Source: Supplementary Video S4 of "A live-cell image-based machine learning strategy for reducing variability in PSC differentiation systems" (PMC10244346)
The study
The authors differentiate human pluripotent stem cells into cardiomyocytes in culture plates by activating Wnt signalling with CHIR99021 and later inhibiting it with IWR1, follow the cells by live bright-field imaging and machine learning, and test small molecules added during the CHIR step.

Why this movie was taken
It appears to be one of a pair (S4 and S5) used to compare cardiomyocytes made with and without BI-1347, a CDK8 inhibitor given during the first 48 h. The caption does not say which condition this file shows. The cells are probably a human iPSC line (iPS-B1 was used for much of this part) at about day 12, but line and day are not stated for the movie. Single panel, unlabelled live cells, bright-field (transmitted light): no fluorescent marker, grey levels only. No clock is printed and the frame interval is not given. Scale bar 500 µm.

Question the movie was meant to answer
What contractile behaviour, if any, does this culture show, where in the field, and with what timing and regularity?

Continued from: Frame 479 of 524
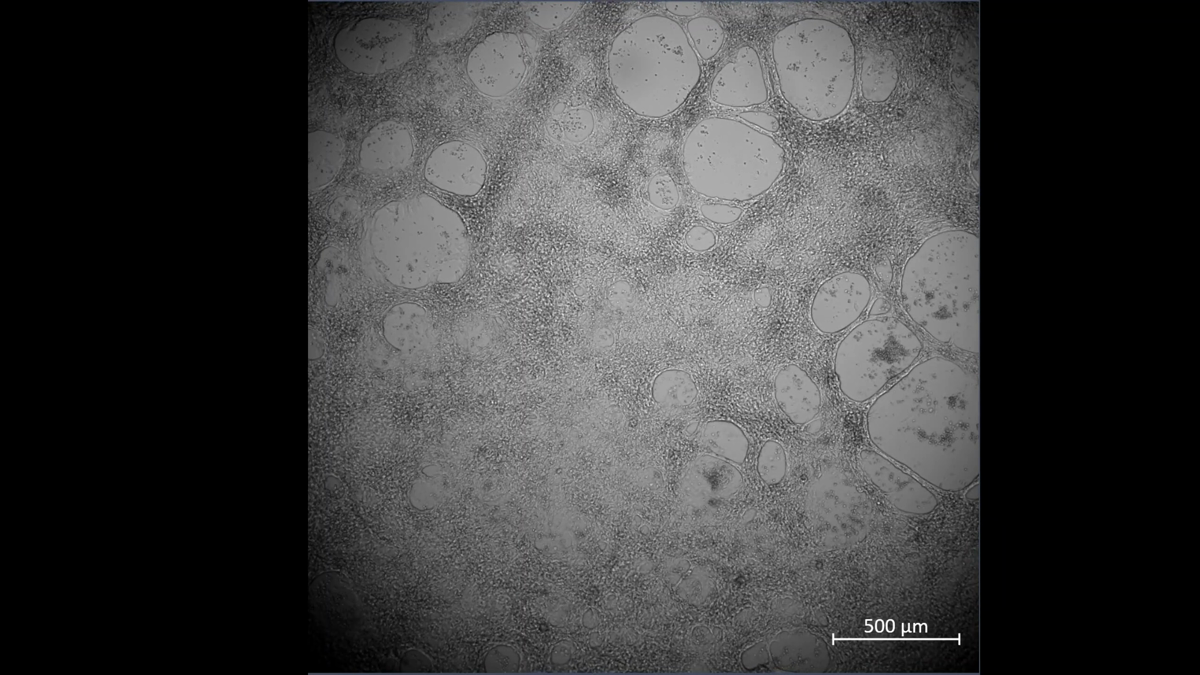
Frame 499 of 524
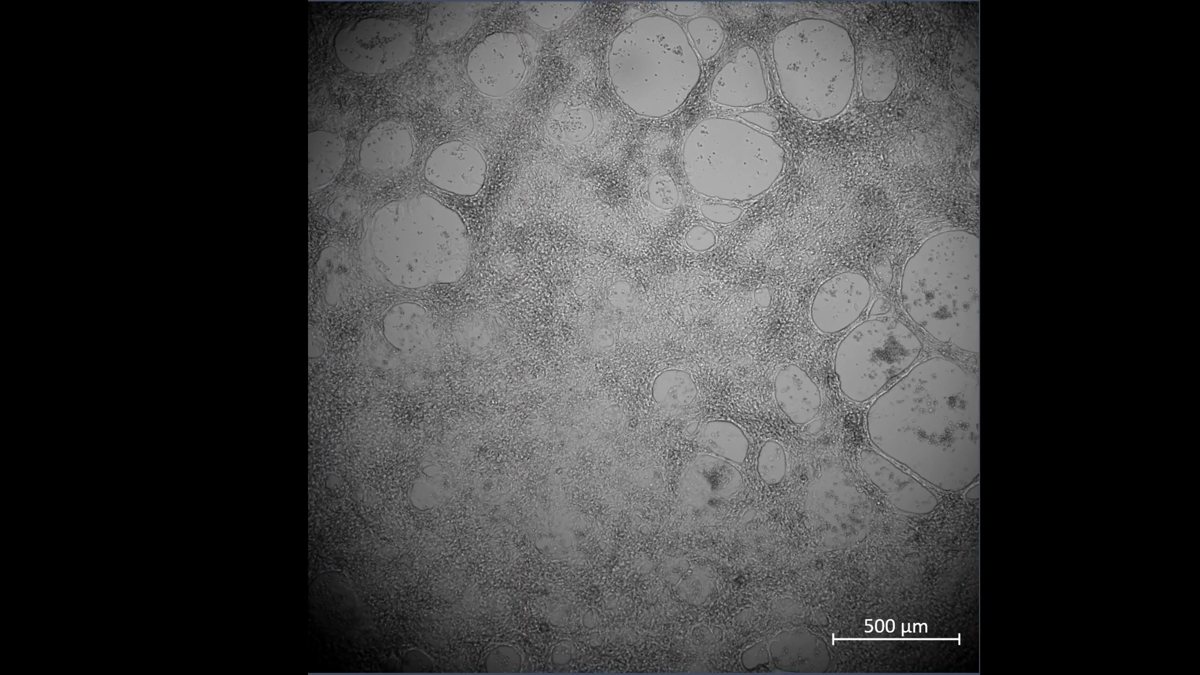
Cardiomyocytes in this sheet most likely contract an eighth time, on schedule. After the far edge stirs at frame 479, the upper tissue moves at 480 and the oval clearing at about 480–481; by 482 the large upper clearing, its small neighbours and the oval clearing are drawn roughly 13–19 µm toward mid-sheet. At 486 the upper tissue has moved most of the way back sideways, with the small clearings lifted by about 5–7 µm, while the oval remains partly drawn in. This is the stage also seen at frames 355 and 421, with upper tissue relaxing while the margin is still pulled.

By 489 both regions lie roughly 5–10 µm past rest toward the margin, or just past that peak in the upper tissue; by 492 they are essentially back and stay there. A late-shortening patch fits best, with recoil or uneven pull between neighbours possible.

The event lasts about 13–14 frames. Eight beats now average about 64–65 frames apart, so one stable pacemaker, probably toward or beyond the far edge, remains likeliest. The next would fall near 547, after the movie ends.

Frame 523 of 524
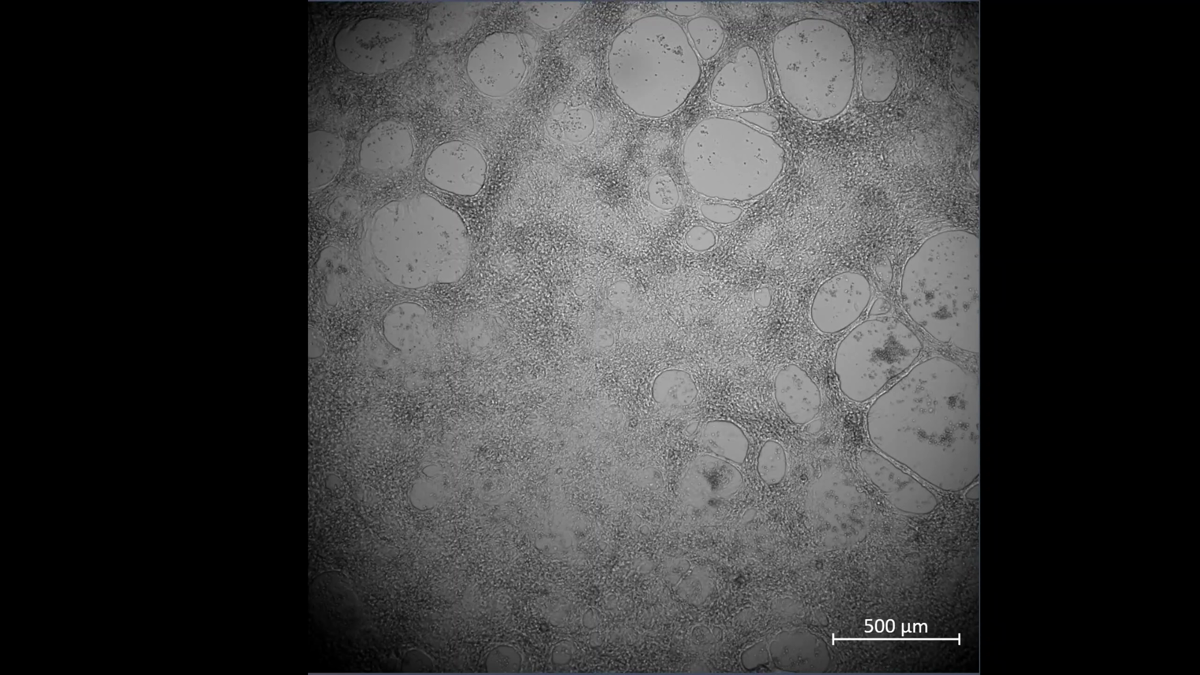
The sheet rests after the eighth beat, with no further contraction visible. The oval clearing, its neighbours in the marginal cluster and the upper clearings keep their outlines from frame 499 to 523 within frame-to-frame flicker. Cardiomyocytes are probably low in calcium while pacing cells recharge; the next beat would fall after the movie ends.

Across the recording, the culture shows eight brief twitches 64–65 frames apart, with no missed or extra beat detected. In each, the far edge moves first by about 6 µm, and the upper and then the marginal tissue is drawn 13–19 µm toward mid-sheet about two frames later, then swings 5–10 µm past rest toward the margin. The sheet returns to the same shape each time, so beating leaves no visible lasting deformation.

Coupled cardiomyocytes driven by one slow, regular pacemaker explain this best. The start order suggests excitation enters from the far side, so the pacemaker may lie there or outside the field. The smaller movement on that side could reflect fewer cardiomyocytes, stiffer tissue or firmer attachment, so displacement alone cannot give the cardiomyocyte fraction or identify the BI-1347 condition.

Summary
This dense sheet, derived from pluripotent stem cells, most likely contains cardiomyocytes coupled by gap junctions and driven by one slow pacemaker. In such cells, an action potential lets in calcium, stored calcium is released, sarcomeres shorten, and calcium removal lets them relax. Only the resulting tissue movement is visible here.

The sheet twitched eight times. At the oval clearing in the marginal cluster the pulls peak near frames 32, 97, 161, 226, 289, 353, 418 and 483, 64–65 frames apart. Each beat has the same course. The far edge, opposite the marginal cluster, moves first by about 6 µm; the upper tissue follows, and the marginal cluster starts about two frames after the far edge. Upper and marginal tissue is drawn 13–19 µm toward mid-sheet, swings 5–10 µm past rest toward the margin, then settles, upper tissue first. The main pull lasts roughly 7 frames and the whole event 13–16. All eight beats are alike in size.

Tissue rested for most of each cycle and regained its shape through frame 523, so beating left no visible lasting deformation. Debris inside the clearings hardly moved, which excludes a jolting plate.

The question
The movie answers this largely. Timing and regularity are clear: eight similar twitches recur every 64–65 frames, varying by about a frame, with no missed or extra pull anywhere in the field. Some frames repeat the one before, so timing is good to about one frame. At a guessed 25–30 frames per second, this is about 23–28 beats per minute.

Location is partly answered. Displacement is greatest around the upper and marginal clearings and smaller, but earlier, on the far side. Tissue between the far-side and upper clearings shortens first; tissue between mid-sheet and the margin is first stretched, then shortens slightly past its resting length. Still, moved tissue need not be contracting tissue. The movie cannot give cardiomyocyte fraction or reveal the BI-1347 condition. In the study's separate calcium movie, transients recur about every 3.0 s with BI-1347 and 3.2 s without, so slow beating alone would not tell the arms apart.

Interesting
1. The tissue moves in two phases. The marginward swing follows every pull at similar size. A later-shortening patch near the margin fits best, because tissue there becomes shorter than at rest. Recoil is possible, as is uneven pull between neighbouring cells on stiff plastic, which gives multiphasic motion even with uniform action potentials (PMC9299844). Fast calcium imaging would test for delayed activation; blocking myosin should then abolish movement but spare the calcium wave.

2. The rhythm is slow and unusually even, and movement always begins at the same edge. One dominant pacemaker, perhaps beyond that edge, is likely; cool medium could also slow it. Confidence is high for regularity and for the order of movement, but low for the source, since in such sheets motion need not follow the electrical path (PMC7511828). Wider-field voltage mapping, temperature control, and ivabradine to test pacemaker current would help, with original timestamps to confirm the rate.

3. The far side moves first but less. It could contain fewer cardiomyocytes, or contract against stiff, firmly attached tissue; in a sister movie from this study, troponin T marks only part of a day-12 culture. The contrast is clear, the reason unknown. Calcium imaging followed by troponin T and connexin 43 staining of the same field, plus traction measurements, could separate these.

